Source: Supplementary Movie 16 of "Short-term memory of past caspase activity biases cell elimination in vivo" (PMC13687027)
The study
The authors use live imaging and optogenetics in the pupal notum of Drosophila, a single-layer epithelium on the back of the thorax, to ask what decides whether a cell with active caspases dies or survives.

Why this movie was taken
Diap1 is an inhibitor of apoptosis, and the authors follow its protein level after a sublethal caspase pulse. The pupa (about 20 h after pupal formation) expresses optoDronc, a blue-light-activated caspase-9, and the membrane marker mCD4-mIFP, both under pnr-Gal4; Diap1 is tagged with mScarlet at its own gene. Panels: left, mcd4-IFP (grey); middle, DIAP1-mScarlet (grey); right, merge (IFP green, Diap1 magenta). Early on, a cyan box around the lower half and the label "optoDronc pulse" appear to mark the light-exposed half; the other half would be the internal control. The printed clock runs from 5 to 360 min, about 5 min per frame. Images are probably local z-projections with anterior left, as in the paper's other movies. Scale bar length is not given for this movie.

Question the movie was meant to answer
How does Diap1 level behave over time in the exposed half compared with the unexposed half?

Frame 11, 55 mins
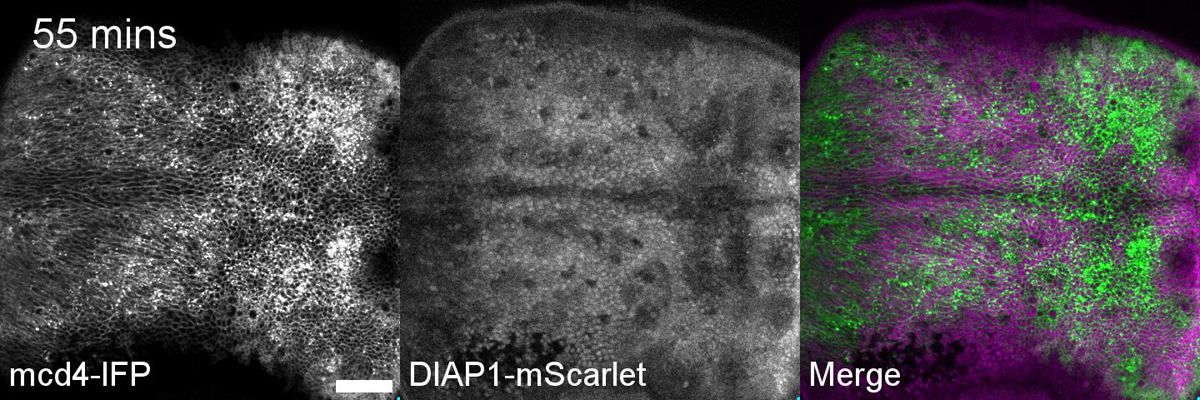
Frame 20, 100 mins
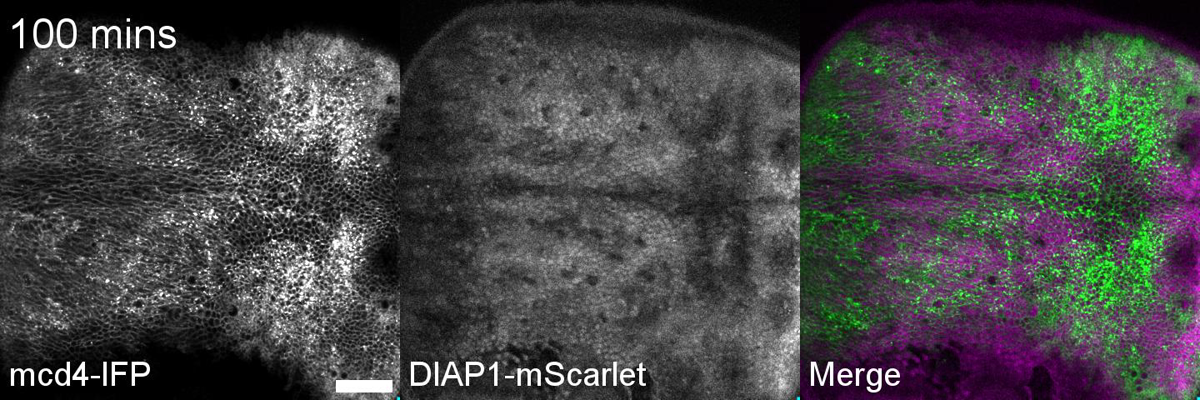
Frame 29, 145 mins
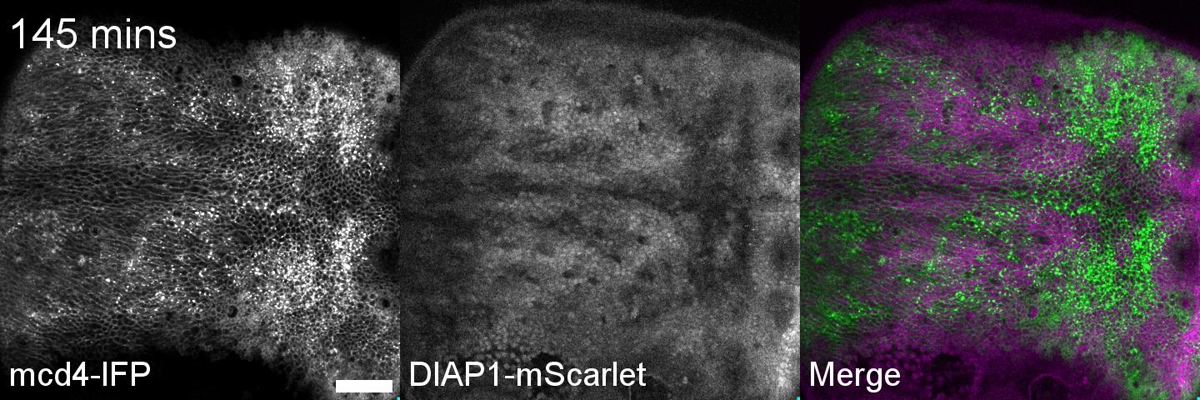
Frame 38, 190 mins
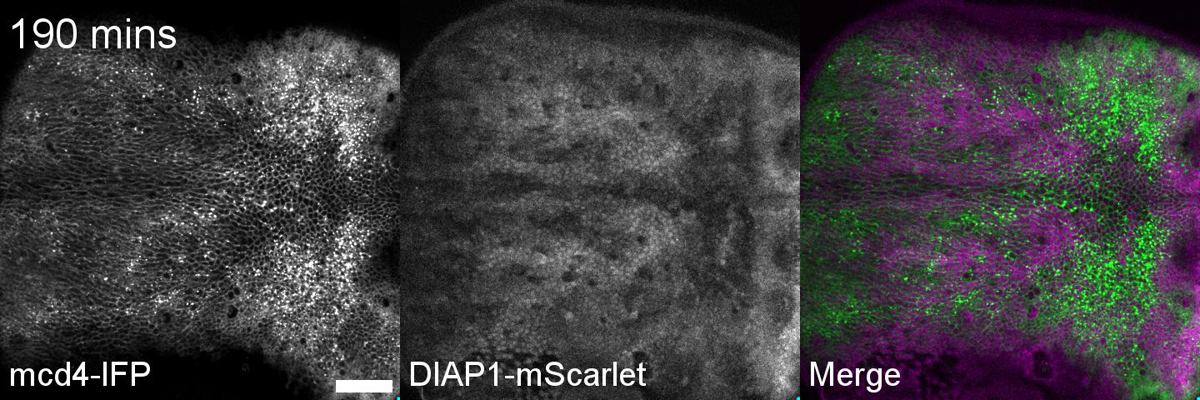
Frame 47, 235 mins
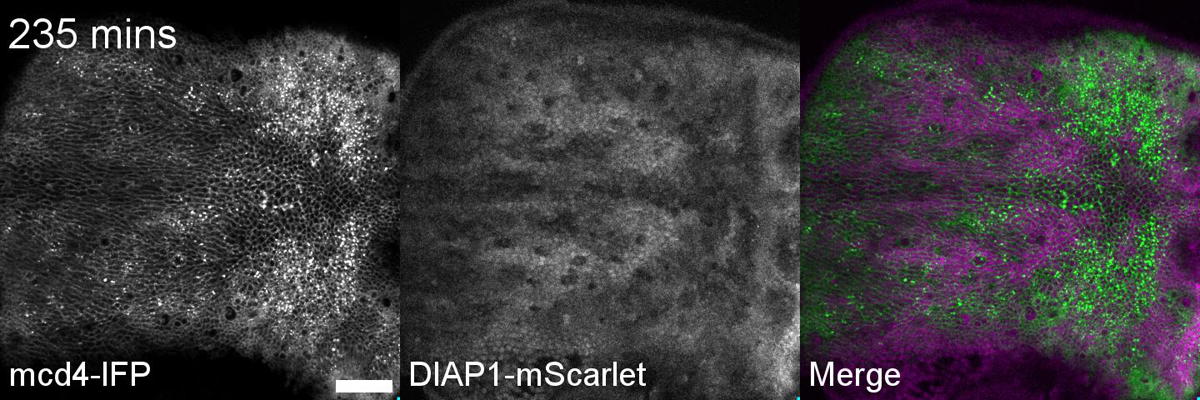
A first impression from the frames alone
Diap1 resolves into roughly mirrored lengthwise territories while cells there become elongated along the body axis. Diap1-mScarlet is nearly uniform beside the midline at first. It then sorts into alternating weak and strong streaks on both sides, sharpening up to about 190 min and persisting afterwards. Over the same period, mCD4 outlines in the anterior paramedial control half look increasingly drawn out along the same axis. Similar bands in the unpulsed notum make a pulse response unlikely. Inference: Diap1 transcription or turnover is regionally patterned, possibly linked to tissue stretch, which would preset local caspase thresholds. Folding or projection depth could also contribute.

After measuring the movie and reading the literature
Apoptosis inhibitor forms mirrored lengthwise stripes
In two of two fly pupae filmed, the signal of a protein that blocks cell death settles into roughly mirrored head-to-tail stripes on the back without needing a light pulse, and in the one pupa where cell shape could be measured well the stripes did not follow cell stretching.

Diap1 restrains caspases, so where it is abundant could help decide which cells survive. The first reader saw Diap1 resolve into mirrored lengthwise streaks while cells there stretched. The streaks are real; the stretching link is not supported.

Tests the claim needs and lacks: a neutral reporter, raw z-stacks or height maps, and death counted by band. None was available, so cause is untested.

Lengthwise bands sharpen in 2 of 2 Diap1 pupae. In Movie 16 they are reproducible between alternate frames (r 0.98-0.995), gain contrast until about 170-200 min in both halves, then level off. They are roughly symmetric from the start. In Movie 15, with no optoDronc, mirror correlation rises from -0.37 to 0.91 by 6 h, then declines to 0.28 at 13 h. Light is therefore not required. The bands lie at different distances from the midline in the two pupae, about 30 against 70 µm, so I do not equate individual bands.

Elongation does not explain them. In Movie 15 cells lengthen on average, but Diap1 and elongation are uncorrelated in 7 of 7 frames (rho -0.02 to 0.10, about 1,700 cells each), and low-Diap1 bands hold less elongated cells. In Movie 16 the control anterior cells were elongated from the start and stayed so, with poor segmentation. One texture measure rose slightly in the pulsed half.

In the single pupa where it can be tested, E-cadherin opposes Diap1 (r -0.94 at 8 h) and its bands come first, independently of apical area. But some opposition exists at the start, and it vanishes or reverses by 16-18 h. It is a correlation from one animal.

Depth remains the main rival. Diap1 is projected at an offset from the apical surface, tubulin::mCherry is dim in roughly similar patches, and bristle-lineage spots follow band brightness. Against it, Diap1 texture is unchanged in low bands and spots dim less than their surroundings.

The source paper shows these bands in Supp. Fig. 6A and 6C and maps them in 6D, although the text passages name only midline and posterior edge. It also tests the proposed consequence: Diap1 level correlates only weakly with optoDronc-induced extrusion (r -0.086 and -0.134). Local threshold presetting by Diap1 is thus largely answered. What I did not find in print is the temporary E-cadherin opposition, and that needs more pupae.

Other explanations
(1) Projection depth, tissue thickness or nuclear position (about 35%, may coexist). For: Diap1 is maximum-projected at an offset from the apical reference (general Methods); tubulin::mCherry in Movie 14 is low near y 180 and 490 of 720 (138 px bar), about 55 µm from the midline; spot brightness tracks band level. Against: unchanged texture, bright E-cad there, spots dim less than surroundings. Tubulin is pnr-driven so not a neutral control. 
(2) Stretch-dependent Diap1 (about 5%). For: strain activates Yki targets elsewhere (PMC5868995, abstract only); mean elongation rises as bands form; block rho with area 0.38 at 4 h. Against: no elongation correlation in 7 of 7 frames; area rho falls to 0.13 and 0.01, and to -0.11 and -0.33 once E-cad is held. 
(3) Pulse response (under 3%): control half and unpulsed Movie 15 band. 
(4) Bleaching, noise, display scaling (under 3%): a check. 
(5) Bristle-row Notch prepattern: untested; bristle spots occur across both low and high bands, so low bands are not simply bristle rows.

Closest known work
PMC13687027 (source; passages opened, Supp. Fig. 6 viewed): nearest result, same tissue and knock-in, bands shown and mapped; text discusses only midline and posterior edge. PMC12992536 (passages opened): Hbs/Rst high and low territories of the notum tied to cell survival, compaction and ERK; in passages found, Diap1 appears only as an overexpression tool. PMC6677740 (passages opened): lengthwise Notch/proneural stripes in the same notum, earlier; no Diap1 in passages read. PMC5868995 (abstract only). The older Diap1-degradation reporter paper (source reference 27, low midline) was not found and not read. What is left as new: only the description that E-cad bands precede and oppose Diap1 bands, from one pupa.

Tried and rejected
Elongation coupling: no relation in Movie 15; Movie 16 segmentation untrustworthy. Structure-tensor anisotropy of mCD4: control half flat (0.19 to 0.21), pulsed half rises 0.08 to 0.15, a small change in the reader's direction but in the other half. mCD4 against Diap1 in Movie 16: r drifts from 0.06 to -0.42; mCD4 is pnr-driven so uninterpretable as a depth control. GstD-GFP (Movie 11, mosaic) and Proteoflux (Movie 12, pulsed and fading) rejected as neutral controls. Power-spectrum cell spacing: noisy, no clear magnification difference, so the band-position mismatch between pupae is unresolved. Literature searches for ERK compaction, tendon/stripe domains and apical-area apoptosis found nothing closer.

